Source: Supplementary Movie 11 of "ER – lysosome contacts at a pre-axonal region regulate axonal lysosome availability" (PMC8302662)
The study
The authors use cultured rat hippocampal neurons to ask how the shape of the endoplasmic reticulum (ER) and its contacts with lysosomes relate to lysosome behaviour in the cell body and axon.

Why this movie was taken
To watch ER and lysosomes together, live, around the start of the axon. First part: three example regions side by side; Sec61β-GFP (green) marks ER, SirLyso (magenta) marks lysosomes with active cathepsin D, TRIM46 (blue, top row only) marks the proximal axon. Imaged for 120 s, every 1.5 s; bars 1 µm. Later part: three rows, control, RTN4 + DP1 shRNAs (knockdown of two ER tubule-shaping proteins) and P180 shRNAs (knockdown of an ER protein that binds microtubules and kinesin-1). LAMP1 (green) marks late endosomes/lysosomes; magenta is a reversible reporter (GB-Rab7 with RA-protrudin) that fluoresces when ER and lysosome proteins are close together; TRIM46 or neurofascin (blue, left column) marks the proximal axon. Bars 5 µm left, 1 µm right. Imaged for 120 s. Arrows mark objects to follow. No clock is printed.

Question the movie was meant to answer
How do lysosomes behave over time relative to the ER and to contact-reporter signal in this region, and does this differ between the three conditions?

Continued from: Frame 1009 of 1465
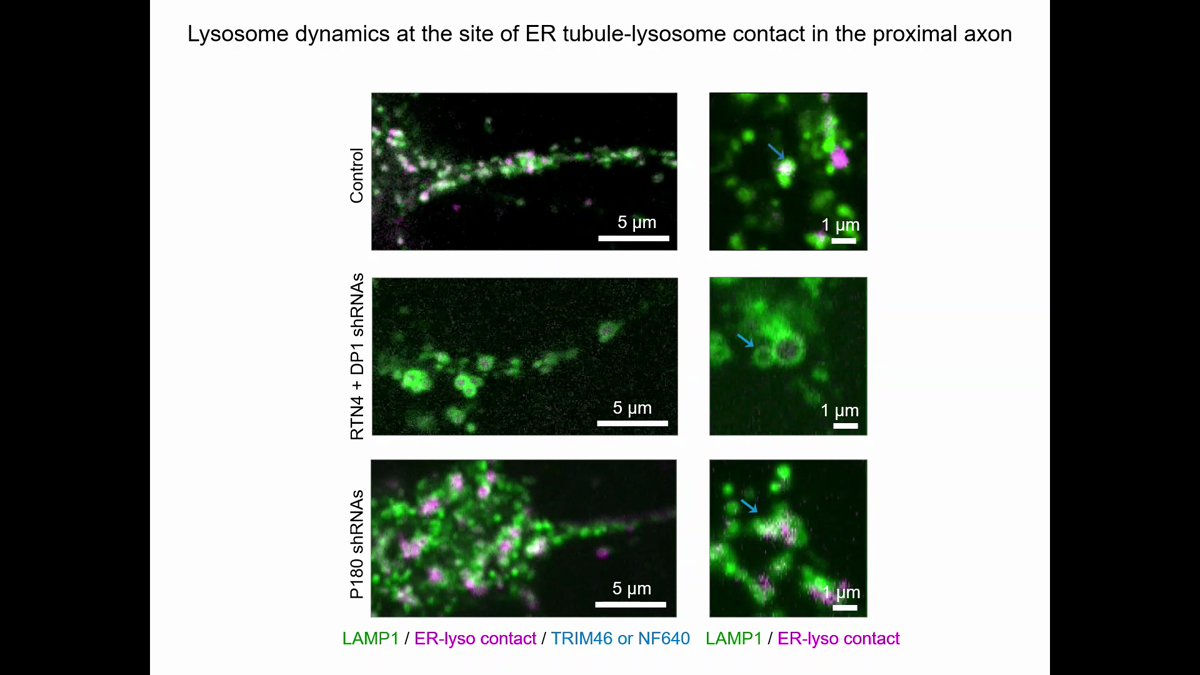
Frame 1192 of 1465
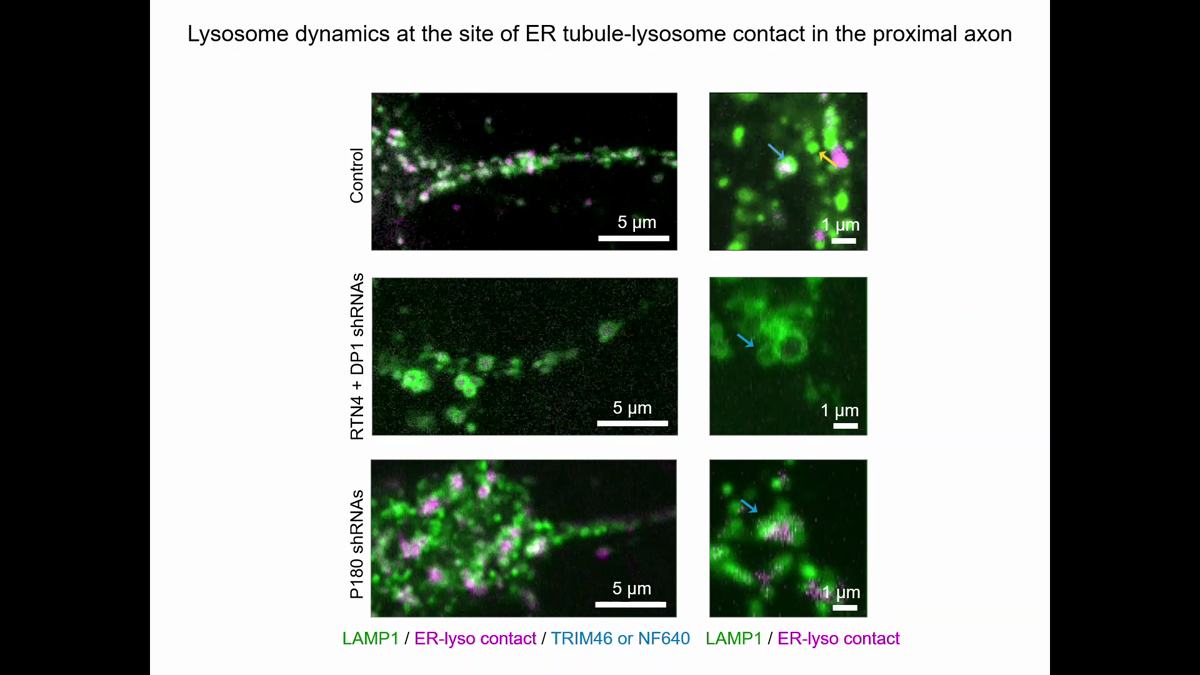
In the control, a contact-rich lysosome appears to divide, and the contact stays with the parent. The arrowed body first carries a LAMP1-positive lobe on one side that already lacks contact signal, becomes rounder, then pushes out a contact-poor lobe toward a neighbouring contact-rich body. That lobe elongates, and in the last step shown a small body lies separate, about 1.4 µm away; the view then holds still, so what it does next is unknown. The intermediate stretched form makes this a strong candidate for division. But since contact-poor membrane sat beside the contact-rich part from the start, a second lysosome that was docked there, slid round and left would look similar. Either way, reporter signal remains on the parent and is not evident on the departing body, which fits ER anchoring one end while a motor, probably kinesin-1, pulls the other.

With RTN4 and DP1 reduced, the arrowed ring stays against its larger partner, with little reporter signal and no product. With P180 reduced, the arrowed clump keeps contact signal and only reshapes, while a bright LAMP1-positive neighbour, separate from the start, drifts out of view. Contact alone therefore seems insufficient; pulling along microtubules may be missing. Reporter and LAMP1 signals both fade slowly, probably by bleaching. The wider views are now held still, so their stillness is uninformative.

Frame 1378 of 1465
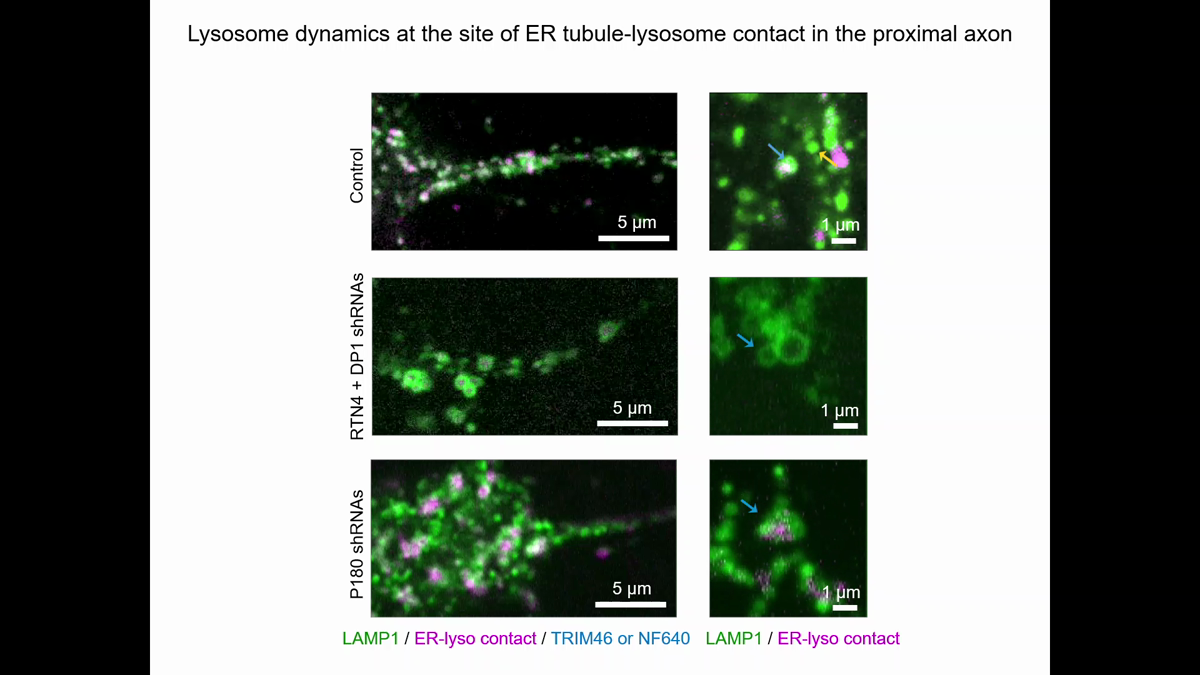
Both knockdowns leave the arrowed lysosomes without a released product, and they appear to stall for different reasons. With RTN4 and DP1 reduced, the small LAMP1-positive ring stays pressed against its larger partner. Its outline becomes clearer, but it neither draws out a neck nor separates, and reporter signal remains scarce. The cluster behind the pair loosens and reshuffles slightly, and faint bodies nearby shift, so the membranes are still mobile. Too few ER tubule contacts probably leave these lysosomes without a place to divide, although two separate, docked lysosomes would look the same.

With P180 reduced, the arrowed clump changes from broad and flat to roughly triangular as a LAMP1-positive lobe rises from one side, while contact signal persists in its base. The lobe never leaves. Contact is therefore kept, but force along microtubules is probably too weak or poorly directed to pull a product free. The control division is now held still, so its stillness is uninformative.

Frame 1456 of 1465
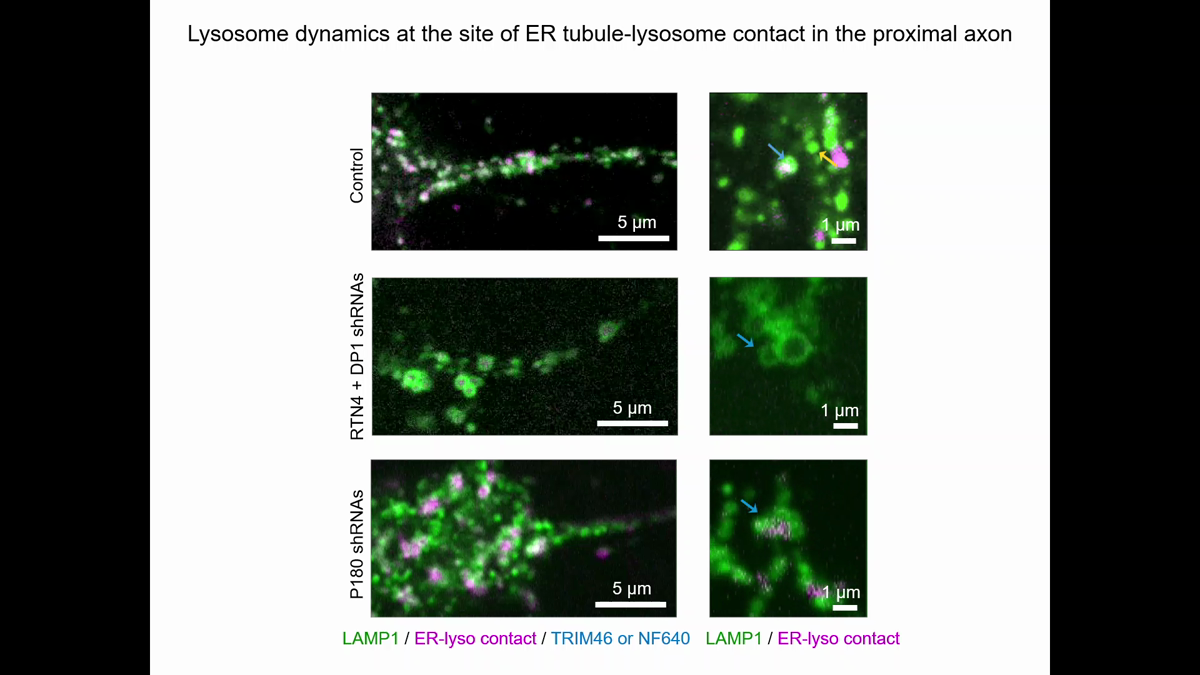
Neither knockdown neuron releases a visible product from its arrowed lysosome by the end. With RTN4 and DP1 reduced, the small LAMP1-positive ring stays docked to its larger partner; neither ring elongates or forms a neck, and contact signal remains scarce. With P180 reduced, the clump flattens slightly and keeps the contact signal in its base, so close ER apposition persists without separation. Its upper lobe lengthens by only about 0.25 µm. A small LAMP1-positive body just above the lobe slips out of view over less than about 1 µm. It has been separate from the clump for as long as this view has played, so it is a neighbour rather than a product seen to leave. Local movement is therefore not abolished.

Together, the examples fit a two-part requirement: tubular ER provides contacts where lysosomes can divide, and P180 probably links those contacts to microtubule-based pulling. Both knockdown close views were followed for far more steps than the control division took, so the missing product is not explained by too short a view. Single cells and the lack of fission or motor markers leave that mechanism inferred.

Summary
Lysosomes leaving the cell body must reach axonal microtubules, and ER tubules running through the same narrow entry may position, divide and release them. Frame numbers give the order; recordings lasted 120 s, but the first regions and the control close view play only short excerpts. By frame 205, one lysosome moved about 4.3 µm in bursts along a Sec61β-positive tubule. Lysosomes in the other two regions resolved into separate bodies, one of which left (by frames 283 and 442), but other lysosomes had joined or lined up with them first. ER co-movement was not resolved.

From frame 460, control axons contained many small, contact-positive lysosomes that kept reshuffling. With RTN4 and DP1 reduced, lysosomes were swollen and contact-poor; the outermost stretched and recoiled, while small faint carriers still moved ahead of it (460–1009). With P180 reduced, contact-rich clumps in the cell body stayed nearly static.

In close view, a control lysosome extended a lobe and a small body separated (by 1192), while neither knockdown example released one, although both were followed much longer (to 1456). ER tubules probably supply division sites, and P180 probably couples them to microtubule pulling, but fission machinery and motors were unlabelled.

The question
The movie answers this partly. Lysosomes can travel beside ER tubules (frames 1–205) and can apparently divide there, leaving one part behind (205–442). In the control, contact signal stays on the arrowed parent while a contact-poor body separates to about 1.4 µm (1009–1192); the view then stops. With RTN4 and DP1 reduced, contact is scarce and the arrowed rings stay docked (1009–1456); in the wider view, thin strands form, break up and recoil, and small carriers move in the axon (460–1009). With P180 reduced, contact persists but clumps only reshape (460–1456). The conditions therefore look different. However, each is represented by selected views without counts, crowding hides individual tracks, ER is not labelled in the knockdowns, and two touching lysosomes separating could resemble fission.

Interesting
The apparent control division is asymmetric: reporter signal stays on the parent, and the membrane that leaves already lacked it (1009–1192). ER may anchor one end, Rab7 may be unevenly distributed, or a docked contact-poor lysosome may have left. Confidence is moderate for the asymmetry and low for the cause. Imaging ER, total Rab7 and LAMP1 through many divisions, with protrudin depleted, would test this.

With RTN4 and DP1 reduced, the outermost swollen lysosome stretches and recoils. The strand ahead of it grows outward, then its brightest part is drawn back about 2 µm (601–727), and later a small body runs about 2 µm inward toward it (907–925). Pulling seems to continue while division into a large product fails. Confidence is moderate for the movements and low for failed cutting, since small carriers may be leaving or joining the strand. Faster volumetric imaging with acute kinesin-1 inhibition and a fission-machinery marker would help.

A contact-rich cluster persists within the busy control axon (643–1009). It could be a local docking or sorting site, or simply a traffic jam. Confidence is moderate that it persists and low about its function. Photoactivating LAMP1 there would show whether lysosomes exchange, and microtubule imaging would show whether tracks end there.

